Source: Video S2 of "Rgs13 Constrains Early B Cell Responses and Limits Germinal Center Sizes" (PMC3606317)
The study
The authors replaced the coding region of Rgs13, a regulator of G-protein signalling, with GFP in mice. GFP reports activity of the Rgs13 locus, and the insertion is also a loss-of-function mutation. They follow B cell responses after immunization.

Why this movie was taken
It is one of a series of intravital two-photon recordings at different days after immunization. The inguinal lymph node of a living, anaesthetised knock-in mouse was imaged 2 days after intraperitoneal sheep red blood cells. Green: GFP-expressing knock-in cells. White: wild-type B cells (eFluor 670) transferred the day before. Red: follicular dendritic cell network (anti-CD21/35-PE). Blue: collagen (second harmonic). White lines: edge of the B cell follicle, drawn by the authors. The eight panels are the same field at about 10 µm depth steps, from shallow (top left, 21 µm) to deep (bottom right, 91 µm). 20× lens; clock 0:00:00 to 0:29:30 (h:min:sec), about 30 s per frame. Scale bar 150 µm.

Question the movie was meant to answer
Where are GFP-expressing cells relative to the follicle at this time after immunization, at which depths, and how do they behave over half an hour?

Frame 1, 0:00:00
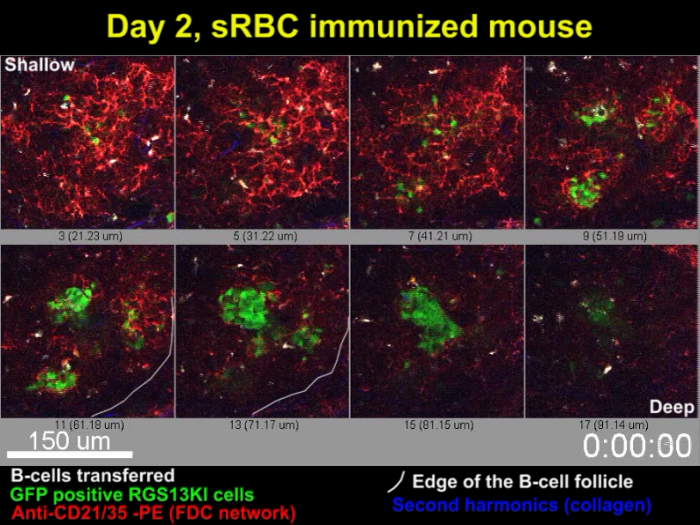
This is a B cell follicle in the inguinal lymph node, built on a mesh of follicular dendritic cells (FDCs) that bear CD21/35 and display antigen. Normally, B cells crawl through this mesh guided by chemokines such as CXCL13. Activated cells get T cell help, and some then proliferate as germinal centres. Rgs13 speeds G-protein shut-off, damping chemokine receptor signalling, and in other work it acts in germinal centre B cells and mast cells (PMC13155577). GFP here therefore marks cells using the Rgs13 locus. The recording asks where the GFP cells sit and whether they roam or stay put.

Two days after immunization, locus activity is concentrated in local groups. Only scattered GFP cells lie among the dense FDC processes at 21–41 µm, but from 51 µm they pack into clusters. The largest, at 71–81 µm, is about 60–70 µm across, holds less FDC label than its surroundings and lies over 50 µm inside the drawn follicle edge. A looser third group threads an FDC patch at 51–61 µm. Whether these are nascent germinal centres is open: after immunization elsewhere, precursors appear by day 3, before germinal centre B cells inside the follicle (PMC5429091), and unimmunized mice already hold some germinal centre B cells (PMC8622872). Fading of label at 91 µm may partly reflect poorer signal at depth.

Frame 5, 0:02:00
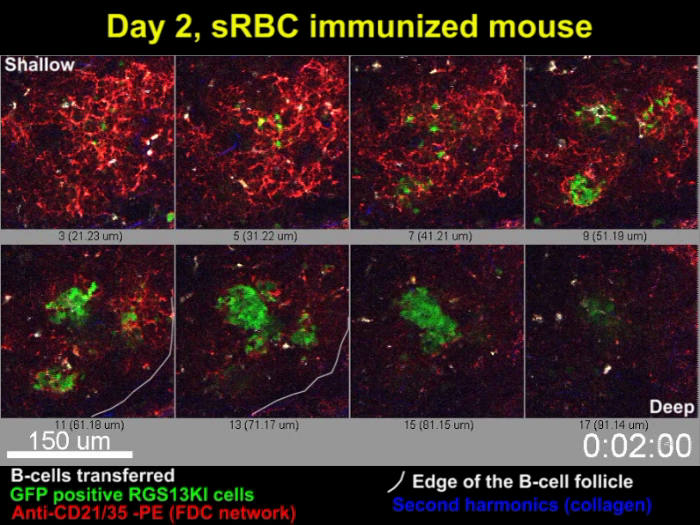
The clusters hold their place while their GFP cells keep moving, so the foci look like confined groups of motile cells rather than fixed clumps. Over two minutes each cluster stays at its site, but cells at its edges and inside it rearrange. At 61 µm, GFP cells line up into a short projection from the upper cluster's margin, though none is seen to detach.

In the FDC mesh above, GFP cells fade at 21 µm as others brighten at 31 µm in nearby positions, while the mesh itself barely shifts. They probably crawled about 10 µm deeper, roughly 5 µm/min and within the range known for follicular B cells, although identities between planes are uncertain.

Most bright objects assigned to the transferred B cells are probably not B cells, because they do not move. In the day 1 recording of this series, transferred B cells step about 2 µm in half a minute, whereas stationary cells with a mixed, autofluorescent-looking signal look like these. A branched one in the upper cluster at 51 µm, closed around a dark centre from the first frame, looks like a macrophage.

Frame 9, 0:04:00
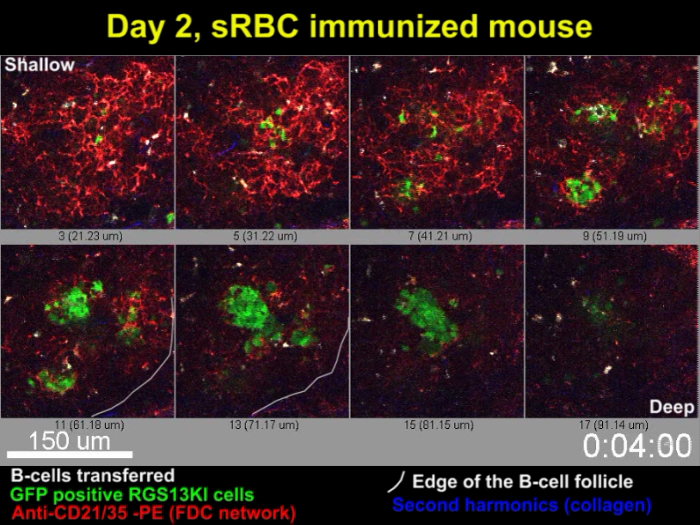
Individual GFP cells are changing shape and loosening from their group without travelling far, which fits amoeboid crawling inside a confined territory. At 61 µm the chain at the upper cluster's margin breaks up: it branches by 3:00, then its link to the cluster thins, leaving a compact GFP body beside the cluster with a dark gap between them. The outer end barely moves, so the linking cells probably withdrew or left the plane. A dim GFP spot below it at 71 µm means contact at another depth remains possible, so this is not clearly an exit.

In the mesh, the small group at 31 µm reshuffles but stays together, alternately rounding and elongating along FDC processes. A GFP cell also brightens at 21 µm, so any movement between depths is probably not only downward, as the last note might suggest.

The bright cells assigned to the transfer at 21 and 31 µm stay almost still, unusual for naive follicular B cells and further reason to suspect some are resident phagocytes.

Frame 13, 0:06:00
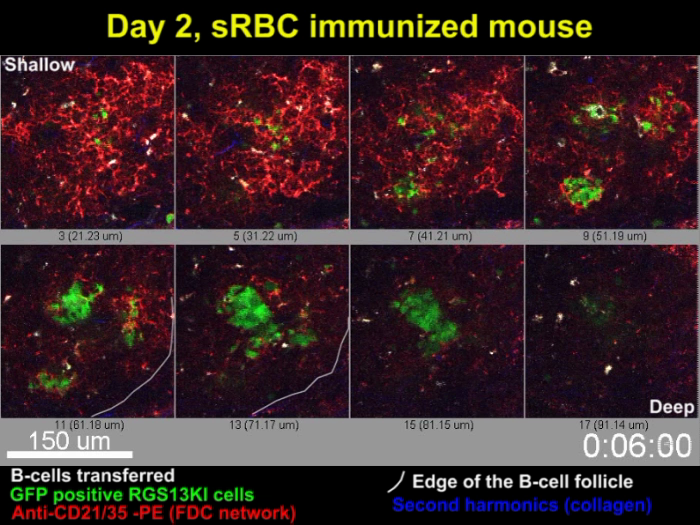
The GFP cell body that had loosened from the upper cluster stays beside it, and the cluster reaches back toward it along the mesh. At 61 µm the outlying body stretches into a hook by 5:00–5:30, and over the same minute a dimmer GFP arm extends from the cluster margin beside an FDC process until only a faint link crosses the dark gap. That link is barely stronger than the signal along FDC processes elsewhere, so contact is possible but not shown. A cell using the process as a track would look like this, as would a cell crawling back into the plane. The cell's failure to leave suggests that local cues or adhesion hold it near the focus, though the movie does not identify them.

In the mesh at 21 µm, a second GFP cell brightens and rounds up while the first persists more dimly. The group at 31 µm shuffles by about a cell width without dispersing.

In the upper cluster at 51 µm, the suspected macrophage still encircles the same dark centre, as it has since the start, with an arm stretched to one side. It could be a phagocyte enclosing a cell or vacuole, but no engulfment is seen.

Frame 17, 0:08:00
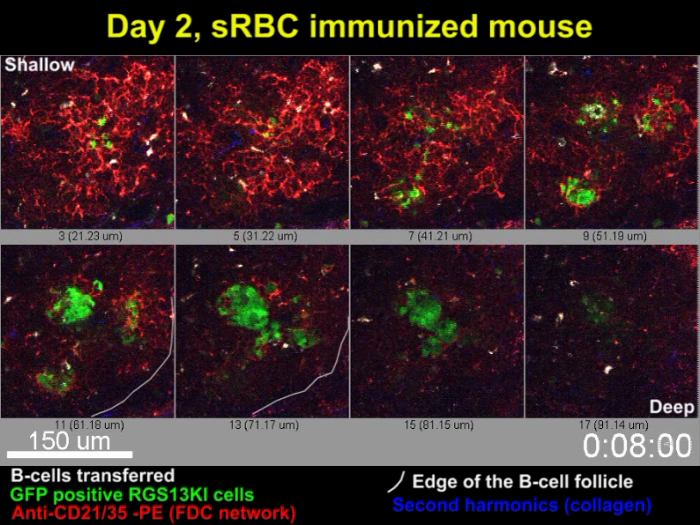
The upper cluster's outlying GFP cell stands clearly apart again, so any link along the FDC process in the last note was brief. At 61 µm the gap is open by 7:00, and the cell then elongates beside an FDC process while the cluster margin looks smoother. It stays within about a cell width of the cluster, and the dim GFP spot beneath it at 71 µm persists, so contact out of plane remains possible.

In the mesh, GFP cells appear to be moving toward the shallower planes. GFP at 31 µm dwindles as one body becomes two at 21 µm. Arrival from below is likelier than division, since no mitotic rounding or pinching is seen. Just above them, another cell elongates, curves and creeps roughly 8 µm toward the pair, about 4 µm/min.

The deep clusters remodel without relocating: at 81 µm the large one draws in between two lobes until only a few micrometres of GFP join them by 7:00–8:00, probably as cells shift inside it. Disrupting Rgs13 has therefore not abolished motility, but how much intact Rgs13 these cells retain is not shown. With no GFP-marked normal cells to compare, its effect on speed or confinement is unknown.

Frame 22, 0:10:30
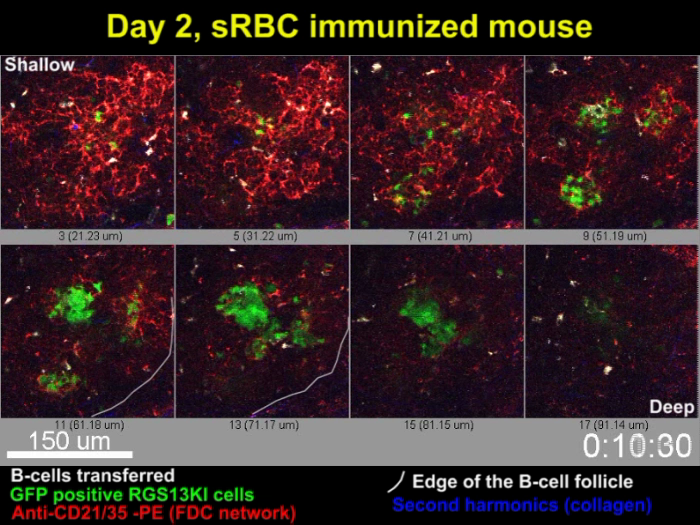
GFP cells in the shallow mesh seem to move back and forth rather than migrate steadily in one direction, which qualifies the upward shift described in the last note. At 21 µm the pair dims from about 9:00, while two or three bodies brighten in nearby positions at 31 µm by 10:00–10:30. This fits cells crawling deeper again. Mesh detail also changes slightly, so a small shift of the tissue in depth could contribute.

The upper cluster's outlying cell leans toward the margin but does not rejoin it. At 61 µm its gap narrows to a faint link along the FDC process around 9:30, then opens again by 10:30, when the cell is star-shaped with short arms, as if probing in several directions. It has strayed no farther, which still points to local retention.

Inside the lower cluster at 51 µm, a dense crescent opens into separate, cell-sized GFP bodies with dark spaces between them. GFP cells are probably rearranging around GFP-negative cells, or some have left the plane. At 81 µm the neck between the lobes widens partly to about 10 µm, so the lobes have not split.

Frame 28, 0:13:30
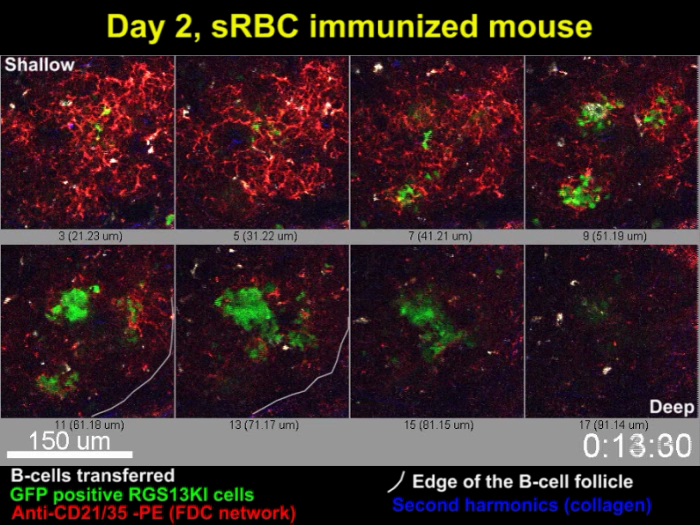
GFP cells in the follicle interior are regrouping between the clusters, which suggests that small, short-lived assemblies form among cells that otherwise roam locally. At 41 µm, separate bodies above the lower cluster give way to one branched, elongated GFP structure by 13:00–13:30. It has two bright centres about 13 µm apart, which favours two touching cells over one stretched cell; signalling between them cannot be inferred. Over the same minutes the group at 31 µm breaks into smaller, dimmer bodies, so some cells may have moved deeper. At 21 µm, one GFP cell stays bright, elongating and shifting by about a cell width.

At 61 µm, the upper cluster's outlying cell is still separate and branched at 11:00, contracts to a small body by 12:00, then lies just off the margin with only a faint link at 13:30. Cells bulge from the lower cluster at 51 µm, giving it a knobbly outline without dispersal. At 81 µm the large focus again thins to a narrow neck between its lobes by 13:00. All the deep clusters keep their sites, so local rearrangement remains far greater than net displacement.

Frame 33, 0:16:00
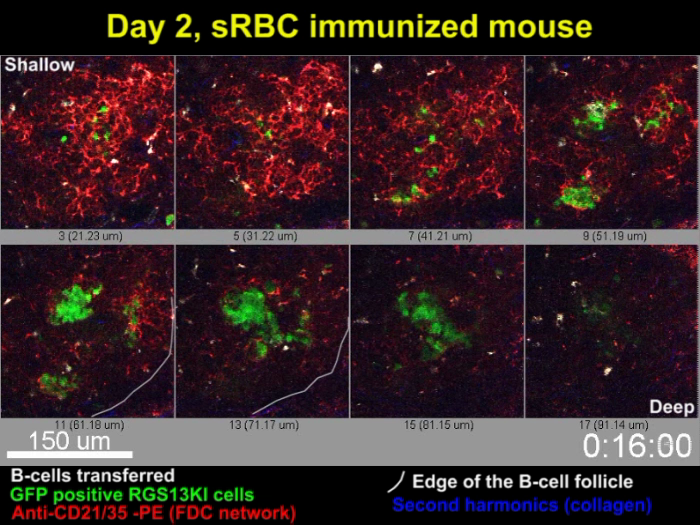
GFP cells are crawling in and out of short-lived contacts in the mesh, while the deep clusters hold their sites. At 41 µm the branched structure from the last note contracts to a compact body by 14:30 as its lower part fades. By 16:00 a second GFP body has brightened about 20 µm from it, toward the lower cluster. It grows from a faint spot at 15:30 in a new place, so it probably arrived from another depth rather than breaking off.

At 21 µm a GFP cell first shows faintly at about 15:00, roughly 40 µm from the central group, and is bright and rounded by 16:00. This is far too fast for new GFP synthesis and maturation, so it probably crawled in from another depth; its route is not seen. Nearby, the central group spreads into several separate bodies.

The lower cluster's bulges at 51 µm draw back into a more compact outline, so they were not the start of dispersal. At 61 µm the upper cluster's outlying cell meets the margin at 14:00–14:30, its firmest link since it loosened. By 16:00 only a fine gap separates it from a rounded cell bulging from the margin.

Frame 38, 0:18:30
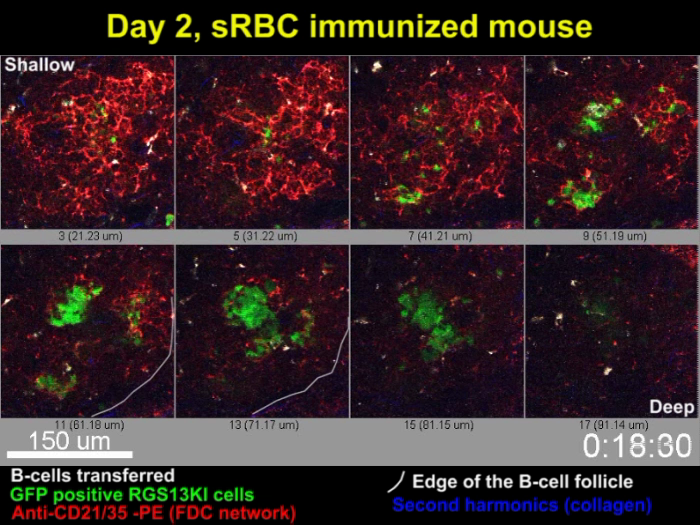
One GFP cell in the mesh gives the clearest case so far of descent through the follicle. The outlying cell that arrived at 21 µm dims from 16:00 and is gone by 17:00, while a body brightens at 31 µm, peaking at 17:00 and gone by 18:30. As that one dims, a new body appears at 41 µm by 17:30 and peaks at 18:00. Each handover shifts sideways by only about 8–9 µm. Because this sequence involves one isolated cell while neighbours behave differently and the mesh stays put, crawling explains it better than tissue drift. Some 20 µm in about two minutes, near 10 µm/min, is brisk but plausible for a B cell, though identity between planes is unproven.

Elsewhere at 41 µm GFP bodies dim and others brighten a cell width away, so contacts there stay brief. At the upper cluster's margin at 61 µm, the outlying cell is clearly separate from 16:30 to 18:00, then reaches toward the margin by 18:30 without a firm join. GFP bodies also reappear beside the lower cluster at 51 µm, but all clusters keep their sites.

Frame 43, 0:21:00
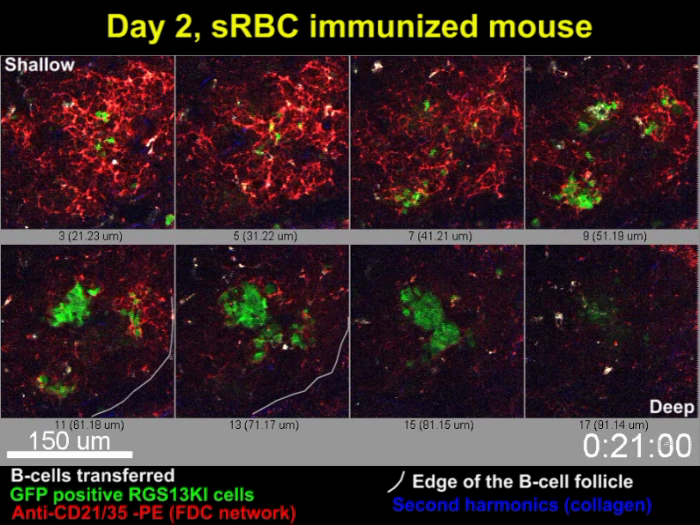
GFP cells are gathering again at the shallow face of the mesh, so exchange between depths continues in both directions after the descent in the last note. At 21 µm, a faint streak beside an FDC process brightens from 19:00 and rounds into a compact body by 20:00–20:30. Below it, one clear body becomes two by 19:30 and about three by 21:00, while GFP at 31 µm breaks into smaller pieces. Cells crawling upward explain this better than division, since no pinching is seen, but individual routes cannot be traced.

At 61 µm the upper cluster's outlying cell finally rejoins: at 19:30–20:00 it stretches along the margin with a broad GFP link, the strongest since the first minutes. It parts again by 20:30 and lies close beside the margin at 21:00, so even firm contact was short-lived.

The large deep cluster narrows modestly between its lobes at 81 µm by 21:00, far less than at 8:00 or 13:00. Its return supports shifting cell packing, although two abutting foci remain possible. At 51 µm GFP cells thin out beneath the suspected phagocyte, which itself stays put, as do the clusters.

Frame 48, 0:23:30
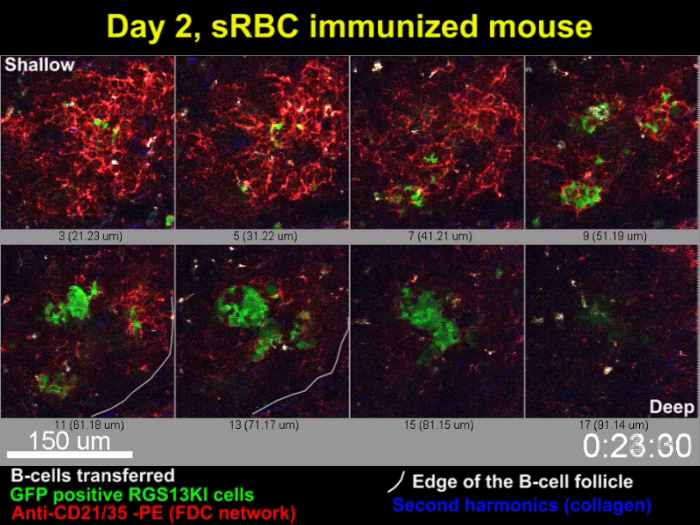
The upper cluster's GFP cells are opening spaces within the group while holding their site. From about 22:00 a dark cleft divides a smaller side group from the main mass at 61 µm, and gaps open on the same side at 71 µm, still there at 23:30. Because the openings span two depths, they probably reflect real repacking, with GFP cells shifting around GFP-negative cells or leaving gaps; what fills the spaces is not shown. The lower cluster at 51 µm also becomes a perforated, ring-like group. At 81 µm the waist widens slightly again, favouring shifting packing over two abutting foci.

In the mesh, the gathering at 21 µm loosens and dims as GFP cells at 31 µm brighten into a curved chain along FDC processes by 23:00, consistent with some crawling back down. Another GFP body appears beside a process at 31 µm, well away from them and just above the cells capping the lower cluster. At 61 µm the outlying cell rejoins the margin by 22:30 and stays broadly linked as it stretches outward.

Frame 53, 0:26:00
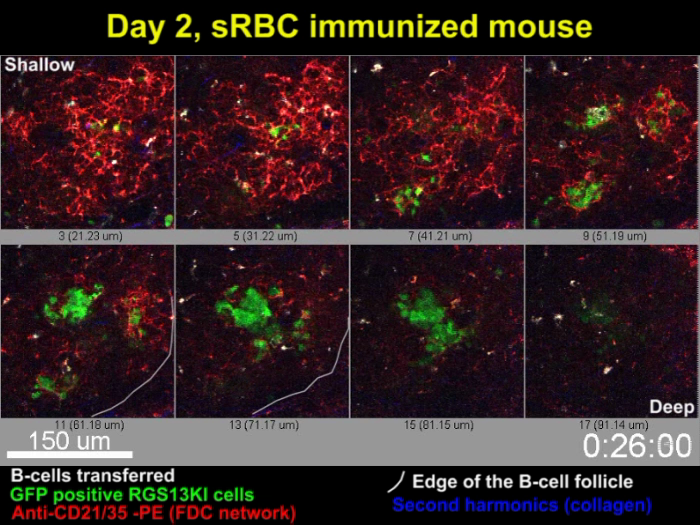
GFP cells capping the lower cluster appear to reach up into the mesh and draw back, so the focus has a restless upper edge. The body seen beside an FDC process at 31 µm peaks at 24:00 and is nearly gone by 25:30. Just beneath it at 41 µm, about 8–10 µm to the side, a GFP body is bright throughout and does not brighten as the upper one fades. A cell or cell part rising briefly from the cap and sinking again fits this; a roaming cell joining the cluster is possible but not shown. Below, at 51 µm, the cluster's ring partly fills in and small GFP bodies sit just outside it, so cells are being reshuffled on several sides.

The upper cluster stays put but loosens further: by 26:00 its side group is an open hook at 71 µm, and its lower lobe there has broken into separate bodies. At 61 µm the outlying cell shrinks toward the margin by 25:00, then extends again, linked throughout.

In the mesh, GFP cells at 21 and 31 µm change shape and exchange neighbours without leaving their area.

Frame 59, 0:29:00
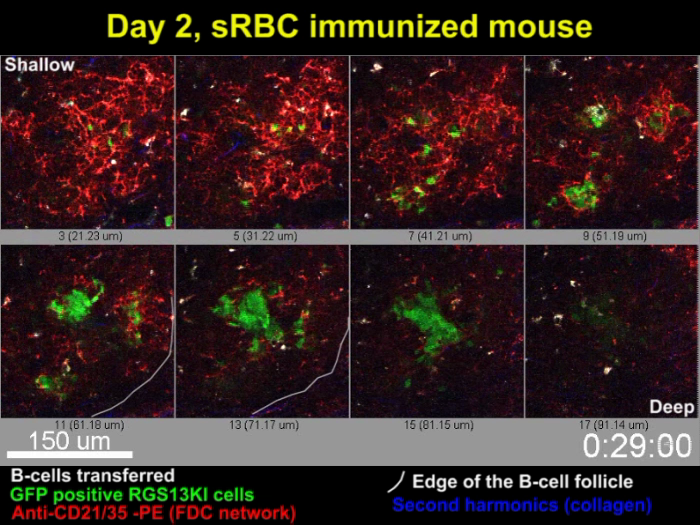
GFP cells are spreading through the mesh between the clusters, making loose routes rather than a new focus. At 31 µm the compact group opens by 28:00 into three bodies spaced roughly 15–20 µm apart along FDC processes. From 27:30 others brighten at 41 µm, and by 29:00 a broken trail of cell-sized bodies runs down to the lower cluster, with more just above it at 51 µm. A body also appears at 31 µm over that cluster by 29:00, a few micrometres to the side of one at 41 µm that fades after 28:00, so a cell is probably climbing out of the cap. Collagen and FDC detail change slightly too, but the tissue shifts far less than the widening gaps between cells, which fit crawling.

The upper cluster closes up: its side group largely rejoins the main mass at 61 µm, so the earlier openings were reversible. Its outlying cell, or a short file of cells, stretches into a thin curved arm, still attached.

After 29 minutes every deep focus holds its site: individual GFP cells move constantly, but the groups stay put.

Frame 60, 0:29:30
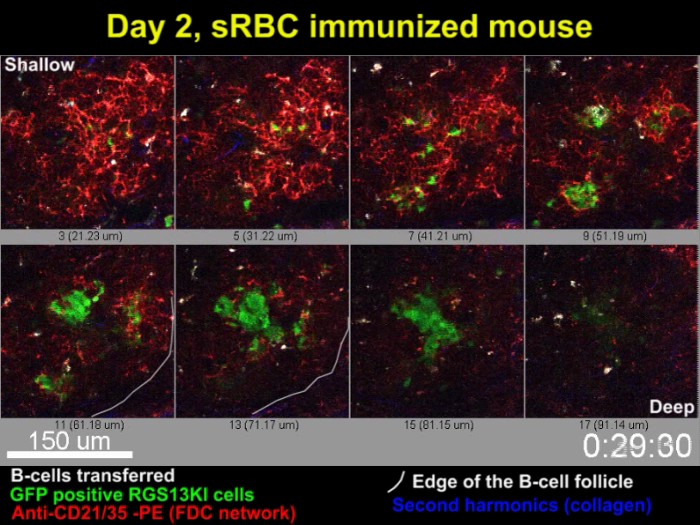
The arm at the upper cluster's margin now looks more like a short file of GFP cells than one stretched cell. At 61 µm it resolves into a rounded body near the margin and a curved outer piece, joined only thinly. The "outlying cell" of earlier notes may therefore sometimes have been several cells moving in and out of contact.

Above the lower cluster, the GFP body at 31 µm brightens and enlarges while the spot beneath it at 41 µm stays dim, which fits a cell still climbing out of the group capping that focus. In the mesh, the three spaced bodies at 31 µm keep their places while GFP at 21 µm mostly dims.

The recording ends with the GFP cells mainly in compact foci from about 51 to 81 µm, inside the follicle, and fewer roaming the FDC mesh above. The foci hold their sites while their cells rearrange. In the day 8 recording of this series GFP cells fill a broad germinal centre some 300 µm wide; whether these small foci would mature into one, half an hour cannot show.

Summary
A B cell follicle is built on a mesh of follicular dendritic cells (FDCs), through which B cells crawl under chemokine guidance. Rgs13 damps chemokine signalling and acts in germinal centre B cells and mast cells (PMC13155577). Here GFP marks cells using the Rgs13 locus. At 0:00 they already form compact foci from about 51 µm, the largest some 60–70 µm across, with scattered cells in the shallower mesh.

Over 29.5 minutes the foci hold their sites while their cells keep rearranging. One or a few cells at the upper focus's margin loosen at 3:30, stay within about a cell width, and clearly rejoin only at 14:30, 19:30–20:00 and from 22:30. At 81 µm the large focus thins to a narrow neck at 8:00 and 13:00 and fills out again. Clefts open within it at 22:00–23:30 and largely close by 29:00. In the mesh, GFP cells appear to exchange between depths, most clearly in one descent from 21 to 41 µm at 16:00–18:00. By 29:00 a loose trail reaches the lower focus. The foci thus look like confined groups of motile cells; whether they are early germinal centres is open.

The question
The movie answers this partly. It answers location clearly: GFP cells lie inside the follicle, scattered among dense FDC processes at 21–41 µm and packed into foci from about 51 to 81 µm (0:00, 16:00, 29:30). Where the edge is drawn, at 61–71 µm, the main foci lie roughly 40–60 µm or more inside it. Dim GFP at 91 µm leaves the lower limit uncertain. Behaviour is answered in outline: foci stay in place, while cells change shape and rearrange (6:00, 16:00, 23:30, 29:30). Within a plane, GFP cells in the mesh step about 1.5 µm per half minute, near 3 µm/min, against 0.5 µm for stationary bright cells. True three-dimensional speeds, identities between planes and exits are not resolved with 10 µm steps. Most bright cells labelled as transferred do not move, unlike the transferred B cells of the day 1 recording, so they are probably autofluorescent resident cells and a poor comparison. Whether immunization produced the foci cannot be judged without an unimmunized control.

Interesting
First, packed GFP foci of similar size already sit near the follicle edge in the day 1 recording, from an earlier stage, whereas at day 8 GFP cells fill a broad germinal centre. Elsewhere, germinal centre precursors appear by day 3, before germinal centre B cells inside the follicle (PMC5429091), and unimmunized mice hold some germinal centre B cells (PMC8622872). The foci could therefore be activated clusters or predate immunization. Confidence in the foci is high, in their origin low. Unimmunized knock-in littermates, GL7/Bcl6 staining and antigen-specific B cells would test this.

Second, the bright, branched cell that stays within the upper focus at 51 µm, closed around a dark centre from 0:00 and changing its arms, may be a tingible body macrophage clearing dying B cells. Such macrophages do not migrate, and their precursors already lie in follicles before germinal centres form (PMC7614509). Confidence is moderate that it is a phagocyte and low that it is engulfing cells. CD68 or MerTK with cleaved caspase-3 staining, plus unlabelled controls for autofluorescence, would help.

Third, a GFP-bright body at the field's edge at 21 µm, beside collagen and outside the dense FDC mesh, stays put for the whole recording. It might be a mast cell, a type known elsewhere to use RGS13 (PMC13155577), or a resting B cell. Confidence is high for immobility, low for identity. c-Kit/FcεRI and B220 staining would distinguish them.

